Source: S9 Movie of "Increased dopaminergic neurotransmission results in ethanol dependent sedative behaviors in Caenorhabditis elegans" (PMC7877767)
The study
The authors place adult Caenorhabditis elegans on agar plates containing ethanol and film how they crawl. They ask how dopamine signalling, and neurons and neuropeptides that may act with it, affect movement on ethanol. They score the number and amplitude of body bends separately for the anterior and posterior halves of each animal.

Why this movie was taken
It shows animals carrying a transgene that overexpresses the neuropeptide NLP-12 in the DVA interneuron, under the nlp-12 promoter. Three such lines were made; which one is filmed is not stated. The animals were on unseeded (food-free) plates with 400 mM ethanol and were filmed at 120 min of exposure. Single greyscale view; the worms appear dark, with crawling tracks on the agar surface. No fluorescent marker is imaged. The methods state recording at 10 frames per second for 1 min; no clock or scale bar is visible in the frames supplied, and many frames in the file are repeats.

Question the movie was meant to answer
How do animals overexpressing NLP-12 move, and what posture do the front and rear halves of the body take, after 120 min on ethanol?

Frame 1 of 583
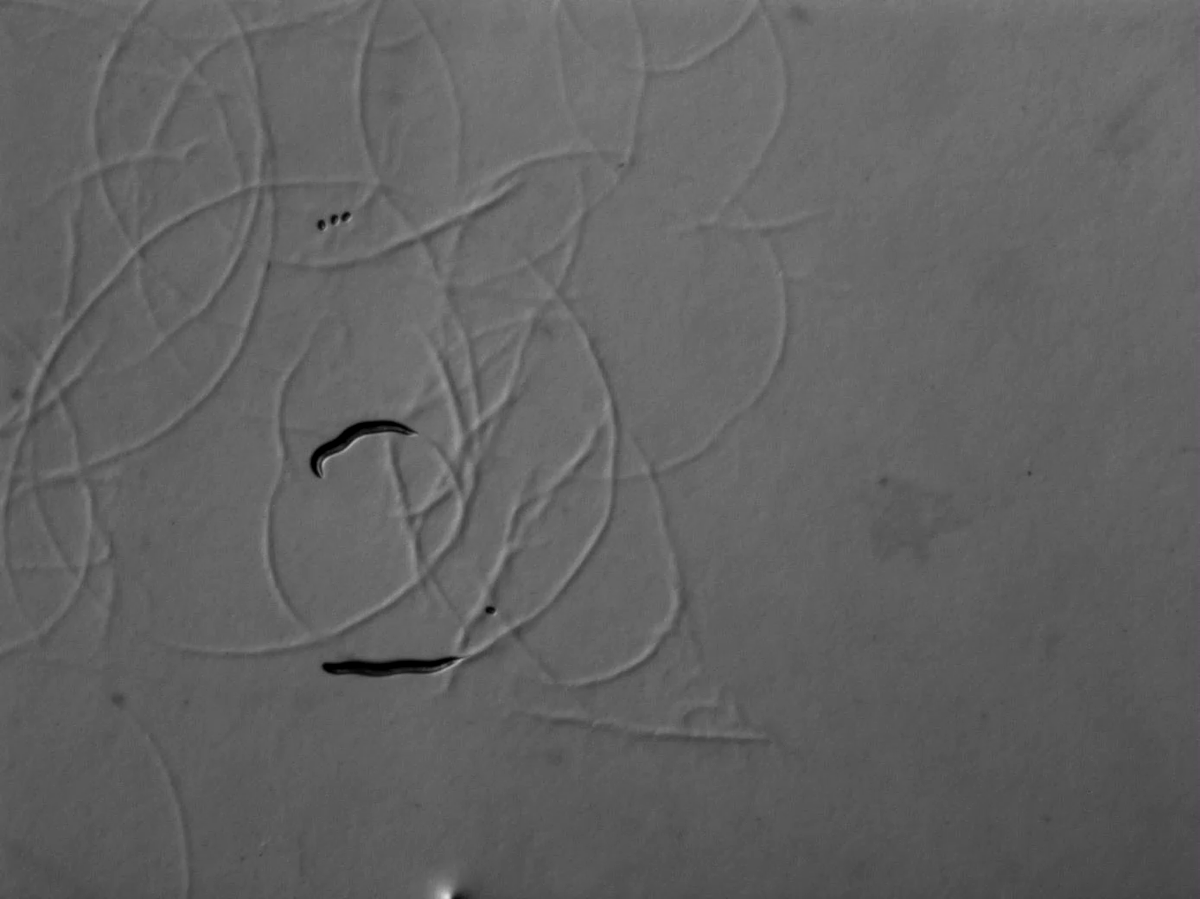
Two adult worms are being filmed while crawling on ethanol agar. From other work, a worm crawls on its side by alternately contracting dorsal and ventral body-wall muscles: cholinergic motor neurons excite one side while GABAergic neurons relax the other, and proprioception passes each bend from head to tail. DVA, an interneuron with its cell body in the tail and a process running the length of the nerve cord, is stretch-sensitive and releases NLP-12, a cholecystokinin-like peptide that can enhance acetylcholine signalling to muscle; dopamine promotes that release, and overexpressing NLP-12 without ethanol makes body bends about three times deeper [PMC4148232]. Ethanol impairs crawling in other work [PMC3969370], yet the wild-type worm in this study's companion film, at the same dose and time, crawls about three body lengths with deep bends from head to tail. The experiment asks what excess NLP-12 does to front and rear bending after 120 minutes of exposure.

At this moment the two animals hold different postures. The upper worm bends its probable head, the blunter end, sharply into a hook, while its rear tapers along a shallow arc. The lower worm lies almost straight, with only slight ripples along its body, so its muscles hold little dorsal–ventral difference. Tracks meet both tapered ends, suggesting earlier forward travel, and many grooves are broad, weakly undulating arcs, consistent with shallow bending and biased turning. The small dark dots are probably laid eggs. One frame cannot show whether either worm is moving or paralysed.

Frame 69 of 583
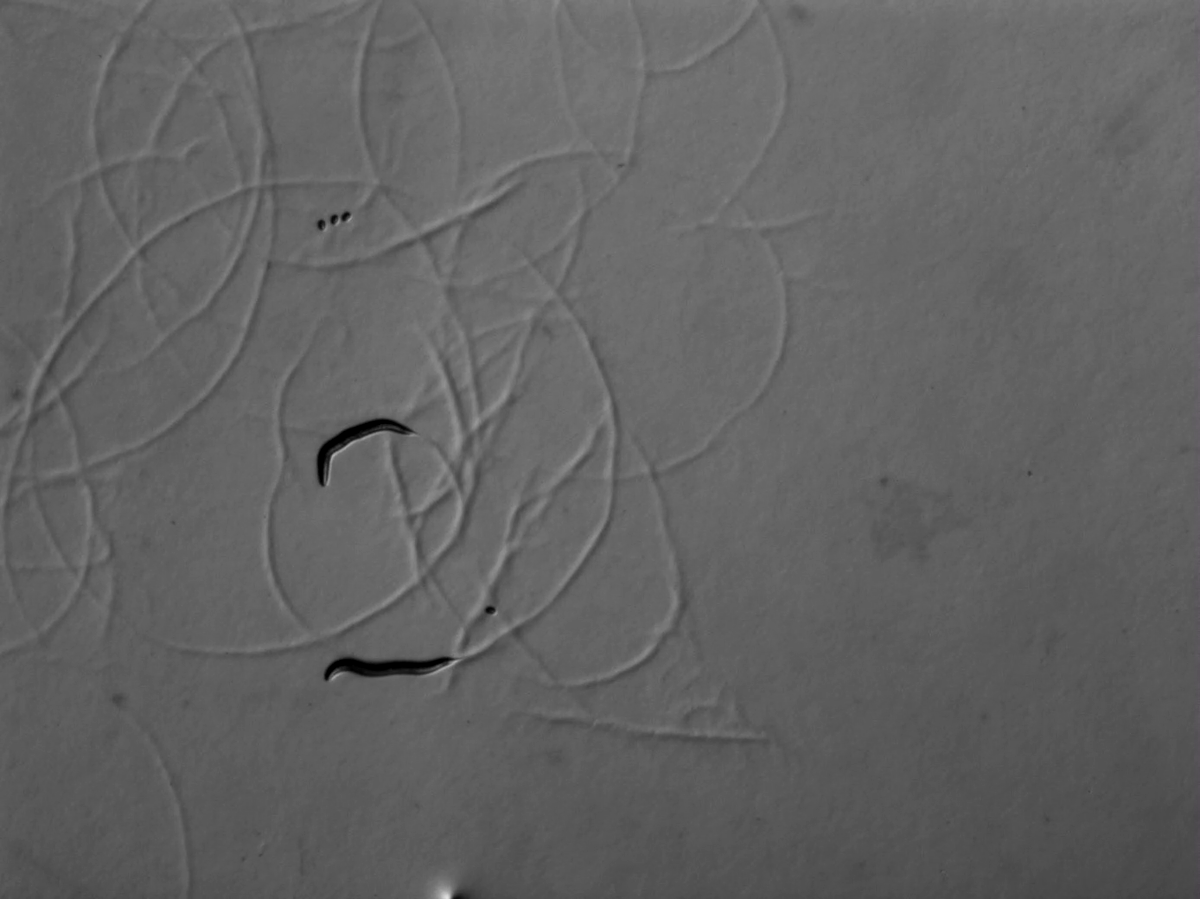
Both worms are actively bending, so neither is fully paralysed, which settles the question left open in frame 1. The lower worm swings its head first to one side and then to the other, ending in a firm hook with a counter-bend just behind it; its anterior muscles therefore still alternate between dorsal and ventral contraction. Its rear half stays nearly straight and its tail barely shifts, so head bending gives almost no forward travel here.

In the upper worm, the sharp head bend opens into a broader corner further back as the head extends beyond it and the tail draws in slightly. Its rear is not passive: the mid-body part of the arc moves back into the rear third, leaving a straighter mid-body. This fits very slow forward crawling with bends passing backward in both halves.

Head bending is much deeper than posterior bending in the lower worm, so the wave probably loses depth on its way back. DVA-released NLP-12 could be shaping this difference, but two animals of one genotype cannot show that.

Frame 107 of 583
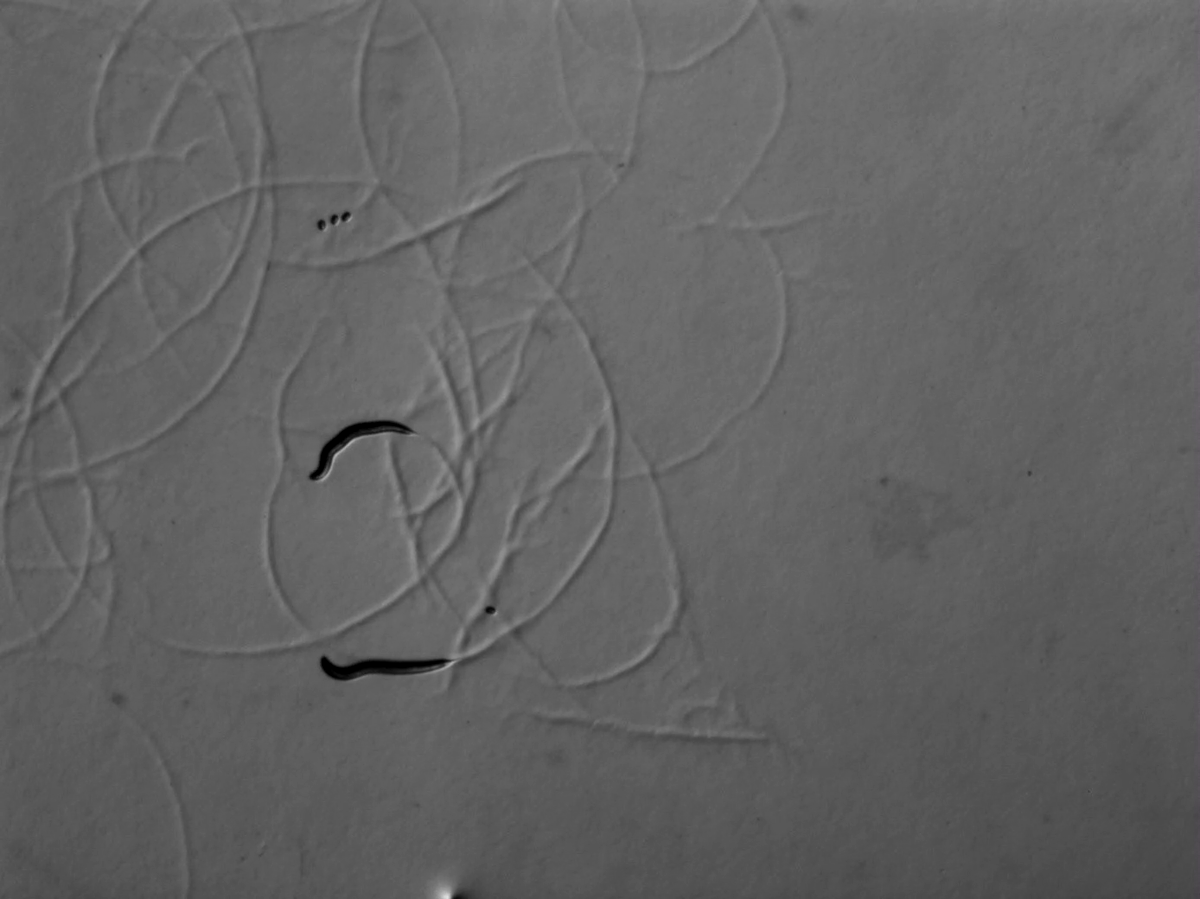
Both worms reverse the direction of their head bend, so their front-end motor circuits are still alternating dorsal and ventral contraction. The lower worm straightens its hooked head and then curls it firmly to the opposite side. The bend that lay just behind the head now sits over a third of the way back and is less than a third as deep, while the rear half stays almost straight. The upper worm holds its deep front curve at first, then turns its head tip outward late in the interval, and the corner behind it relaxes into a smoother arc.

The lower worm gains only about a fortieth of a body length at the tail and the upper worm gains nothing. In the lower animal, bends therefore start in the head and travel, but lose most of their depth before the posterior half. In other work, stretch-sensing B-type motor neurons relay bends backward. Ethanol alone is unlikely to have weakened this relay, because the wild-type worm filmed on the same ethanol carries deep bends to its tail; excess NLP-12 acting together with ethanol is a better guess, though one film per condition is thin evidence.

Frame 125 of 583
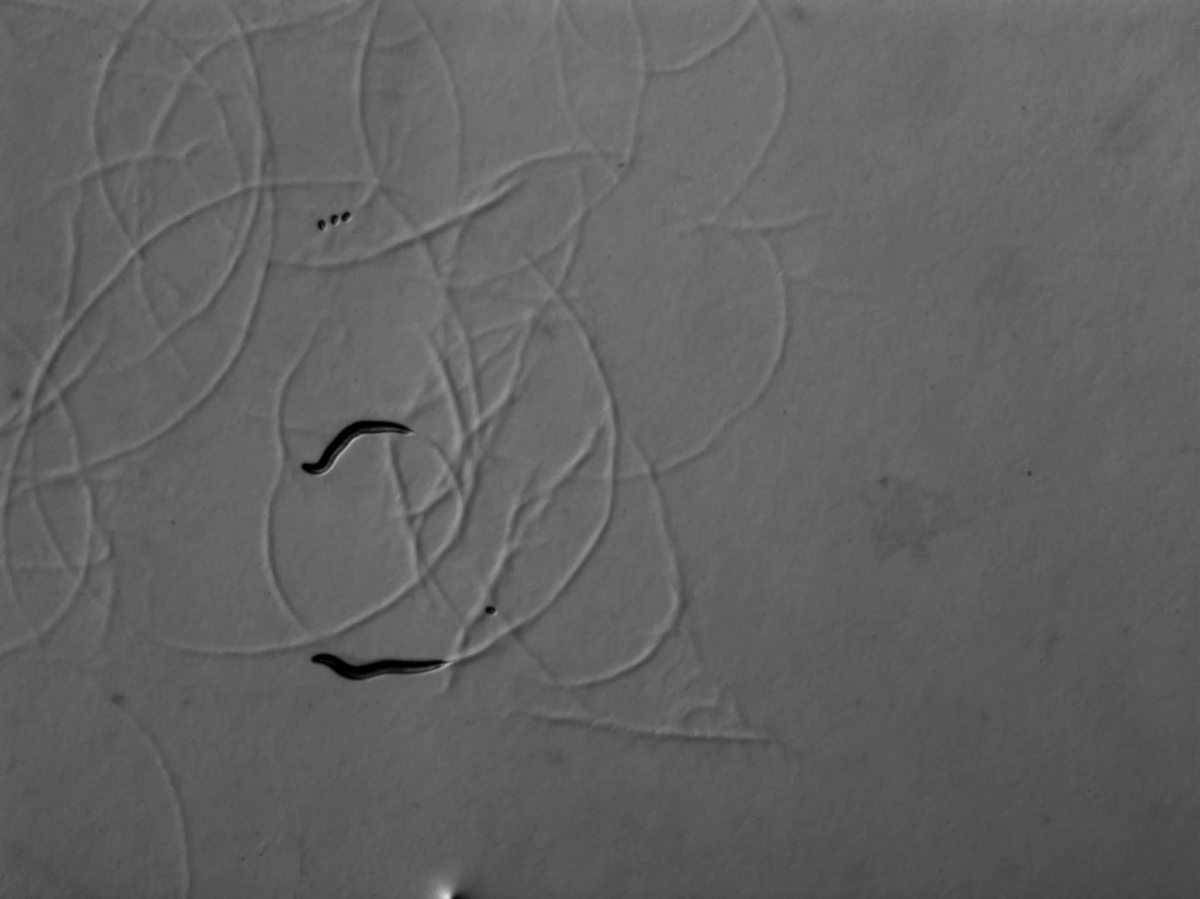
Both worms pass a front bend a short way backward while the head starts the opposite one, so the anterior wave generator is working and the first body segments follow it. In the lower worm, the upturned head lowers and reaches forward, its tip starting to curve the other way. The hook it held now lies behind the head as a clear bend, while the rear half stays nearly straight and the tail draws in only slightly. The upper worm swings its head tip further outward into a firm counter-bend, giving its front an S shape; its rear arc and tail barely change.

Forward progress is thus still small, and bending remains deepest anteriorly. In other work, NLP-12 acts through the CKR-1 receptor on SMD head motor neurons to promote turning during food search [PMC8626090], so excess peptide could help drive these head swings. It does not make the whole body loopy here, as NLP-12 overexpression does without ethanol in that work; the combination with ethanol probably matters.

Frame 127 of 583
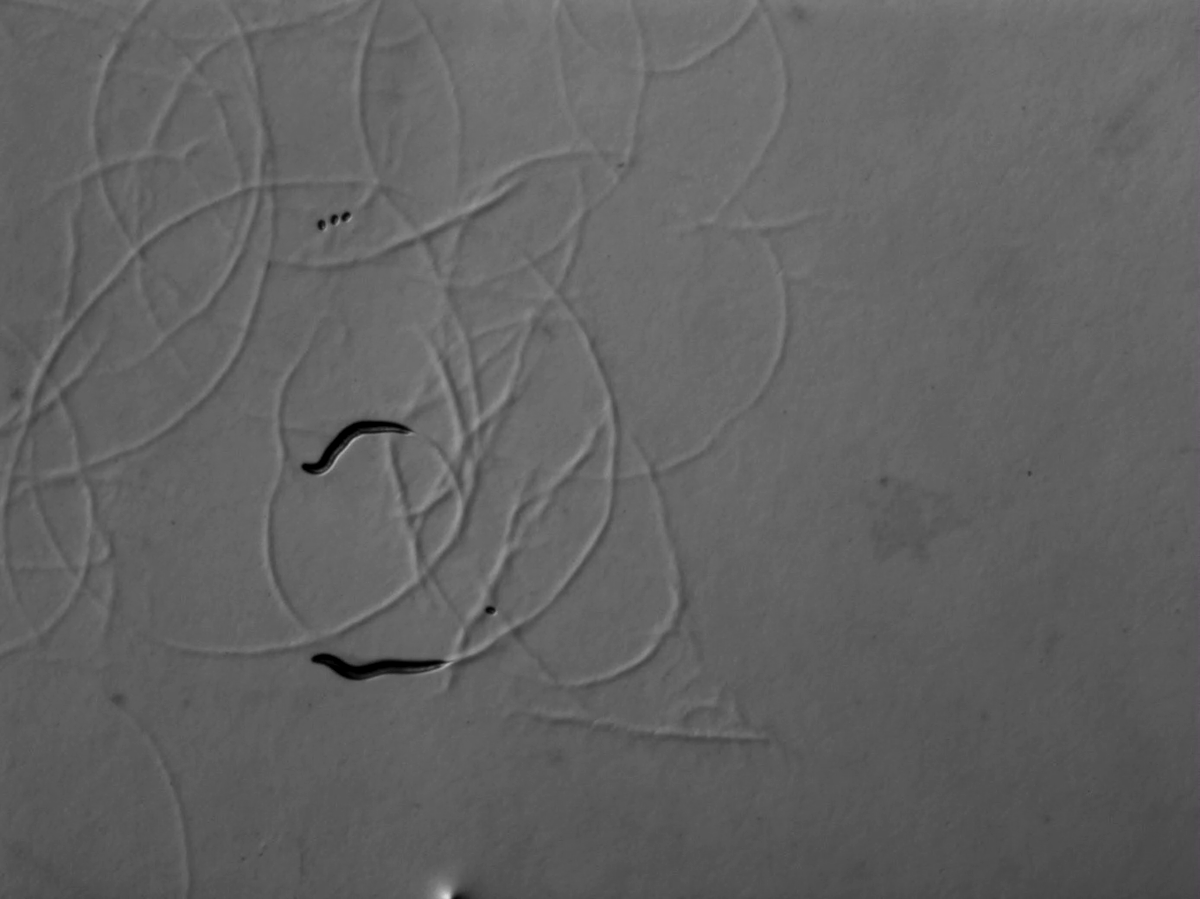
Neither worm visibly changes posture or position over this very short interval. The upper animal keeps its outward head counter-bend and shallow rear arc, and the lower keeps its clear bend behind the head and nearly straight rear.

Because the file contains many repeated frames, this stillness cannot be read as a pause in the motor circuit or as ethanol paralysis. It adds no evidence for or against weak bend propagation or an NLP-12 effect on the head; the front-deep, rear-flat posture simply persists.

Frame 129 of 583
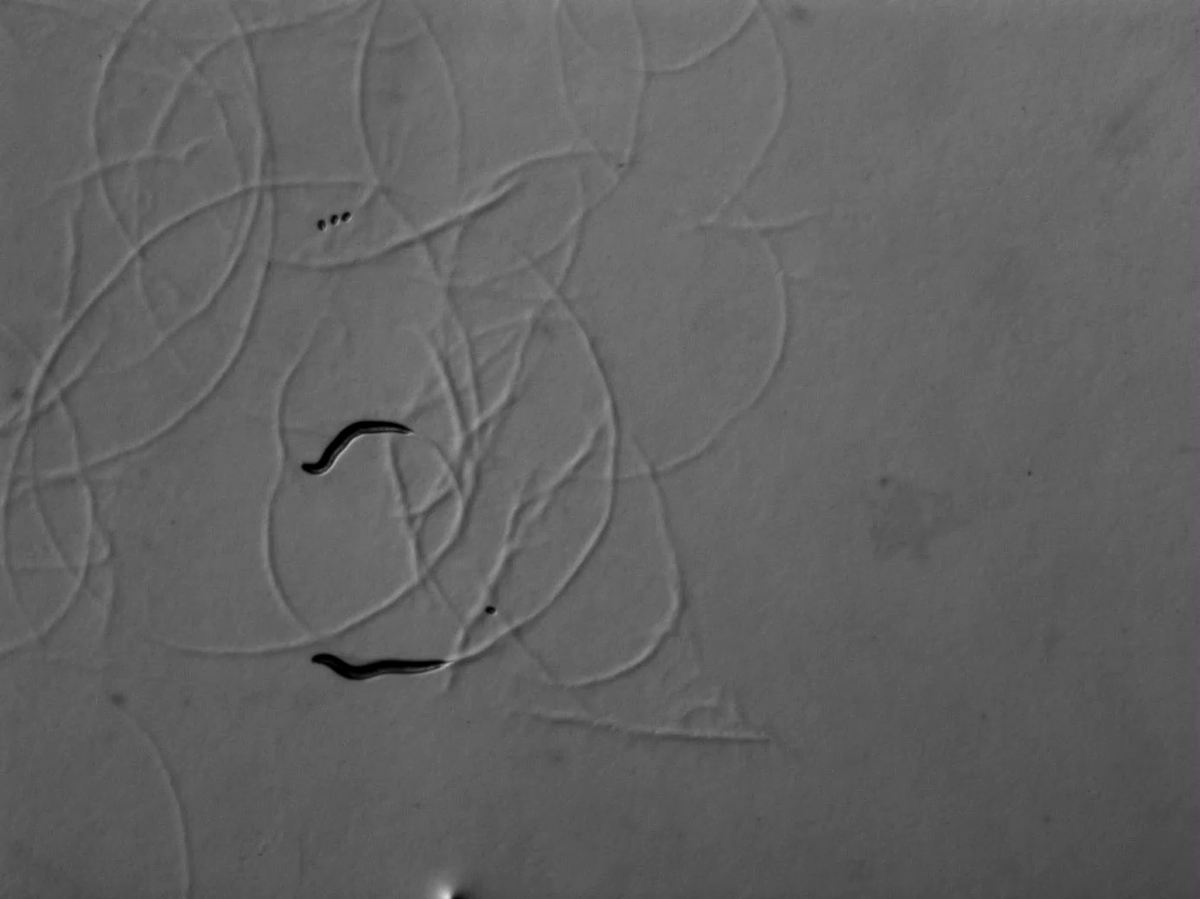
Both worms hold the same posture and position over these two frames, so no new bend starts and none moves backward. The upper animal keeps its outward head counter-bend and shallow rear arc, and the lower keeps the bend behind its head and its nearly straight rear.

This interval is too short, in a file with many repeated frames, to tell a held muscle contraction from missing motion. It therefore neither strengthens nor weakens the idea that bends lose depth toward the tail, or that excess NLP-12 acts on the head circuit.

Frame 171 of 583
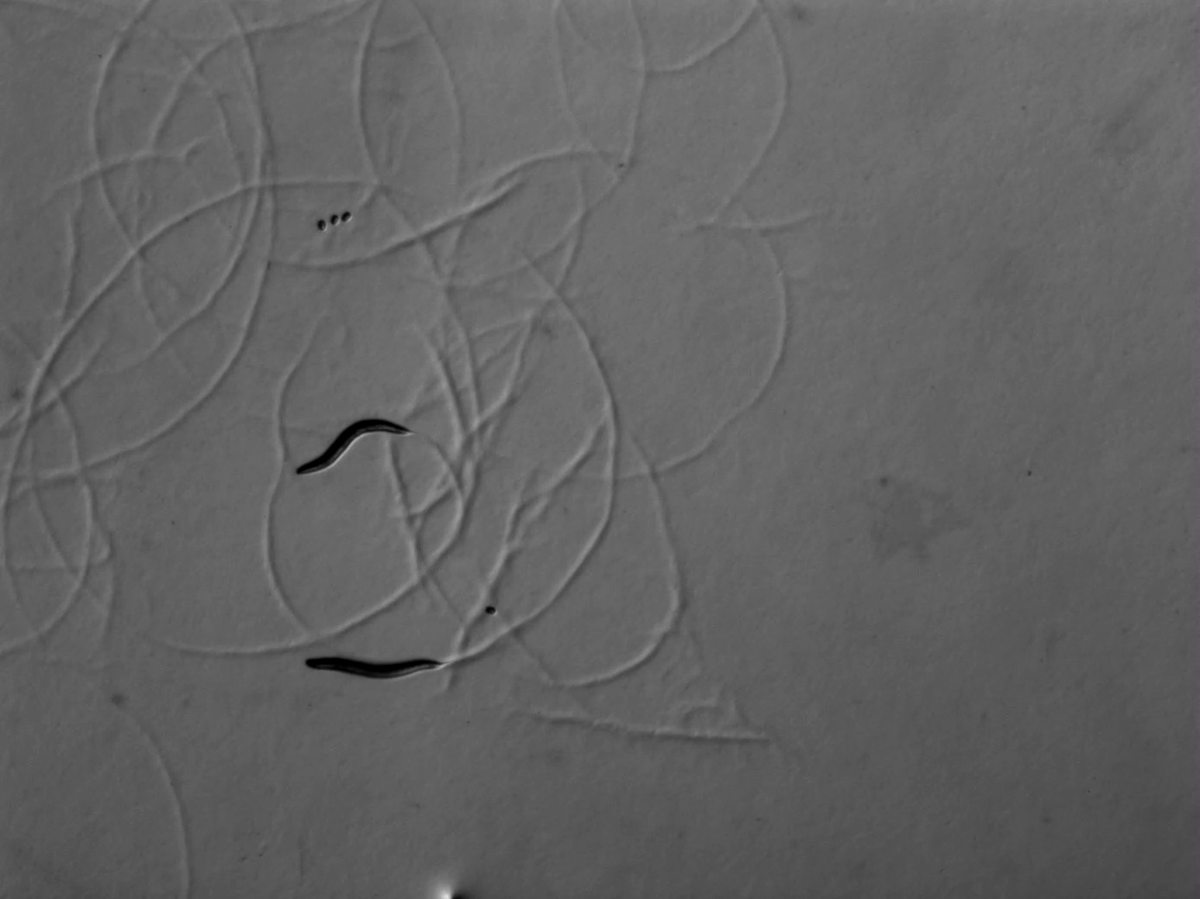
Both worms unwind their head bends while the bend behind moves back, so the wave now reaches and passes mid-body. The lower worm first curls its head tip further into a small hook, then straightens it. The bend behind its head shifts just past mid-body, becoming broader and shallower, and the slight opposite curve ahead of it in the wave arrives near the tail. The upper worm's outward counter-bend flattens into a nearly straight front, leaving its clearest curve in the rear half. The front-deep, rear-flat posture in my frame 127 note is therefore a phase of the cycle, not a fixed state.

The lower worm's head and tail advance by about a twenty-fifth of a body length, and the upper worm's tail by under a fiftieth, so this is very slow forward crawling. Posterior muscles can still take up bends, so shallow wave depth is a better description than paralysis. Stretch in the passing bend would be expected to activate DVA, but no NLP-12 release is imaged here.

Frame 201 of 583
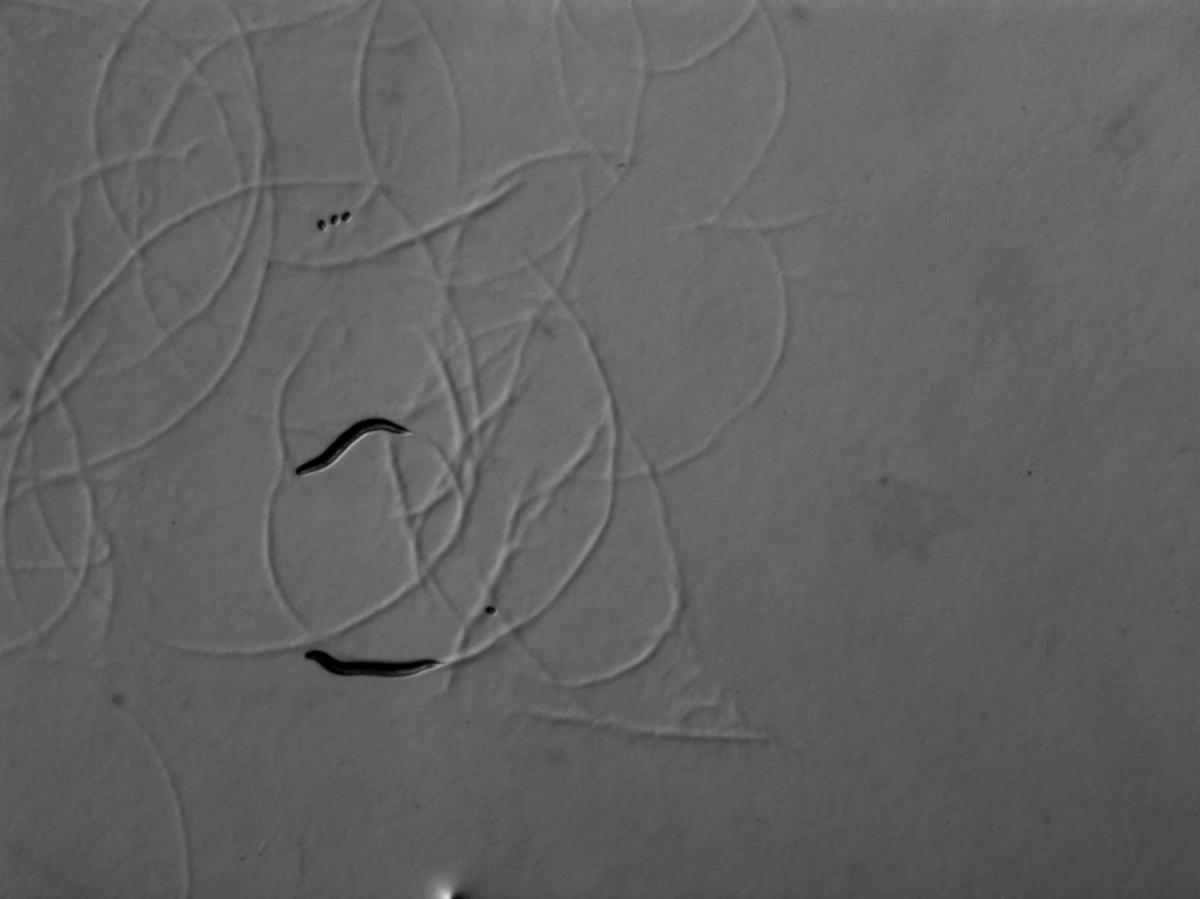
The two worms' motor programmes now diverge: the lower animal starts a new head bend cycle while the upper one nearly stops. The lower worm quickly hooks its straight head to one side. The head then unhooks more slowly as its tip turns back the other way, leaving a small S at the front with the bend just behind the head. Meanwhile the shallow curve near mid-body moves on to about seven-tenths of the way back with little loss of depth, yet the tail scarcely moves. The bend is travelling backward over the agar, so the wave runs but slips instead of pushing the body forward.

The upper worm only slightly straightens its head tip, while its rear arc creeps a little nearer the tail. Because the lower worm moves in the same frames, the stillness of the upper head is a real pause in that animal, unlike the ambiguous one at frames 127–129. It still holds its curves, probably through sustained muscle tone or simply the resistance of the agar.

The lower worm's head and body therefore remain linked: what fails is depth and grip, not the passing on of bends. This film alone cannot say whether ethanol, excess NLP-12 or both cause that.

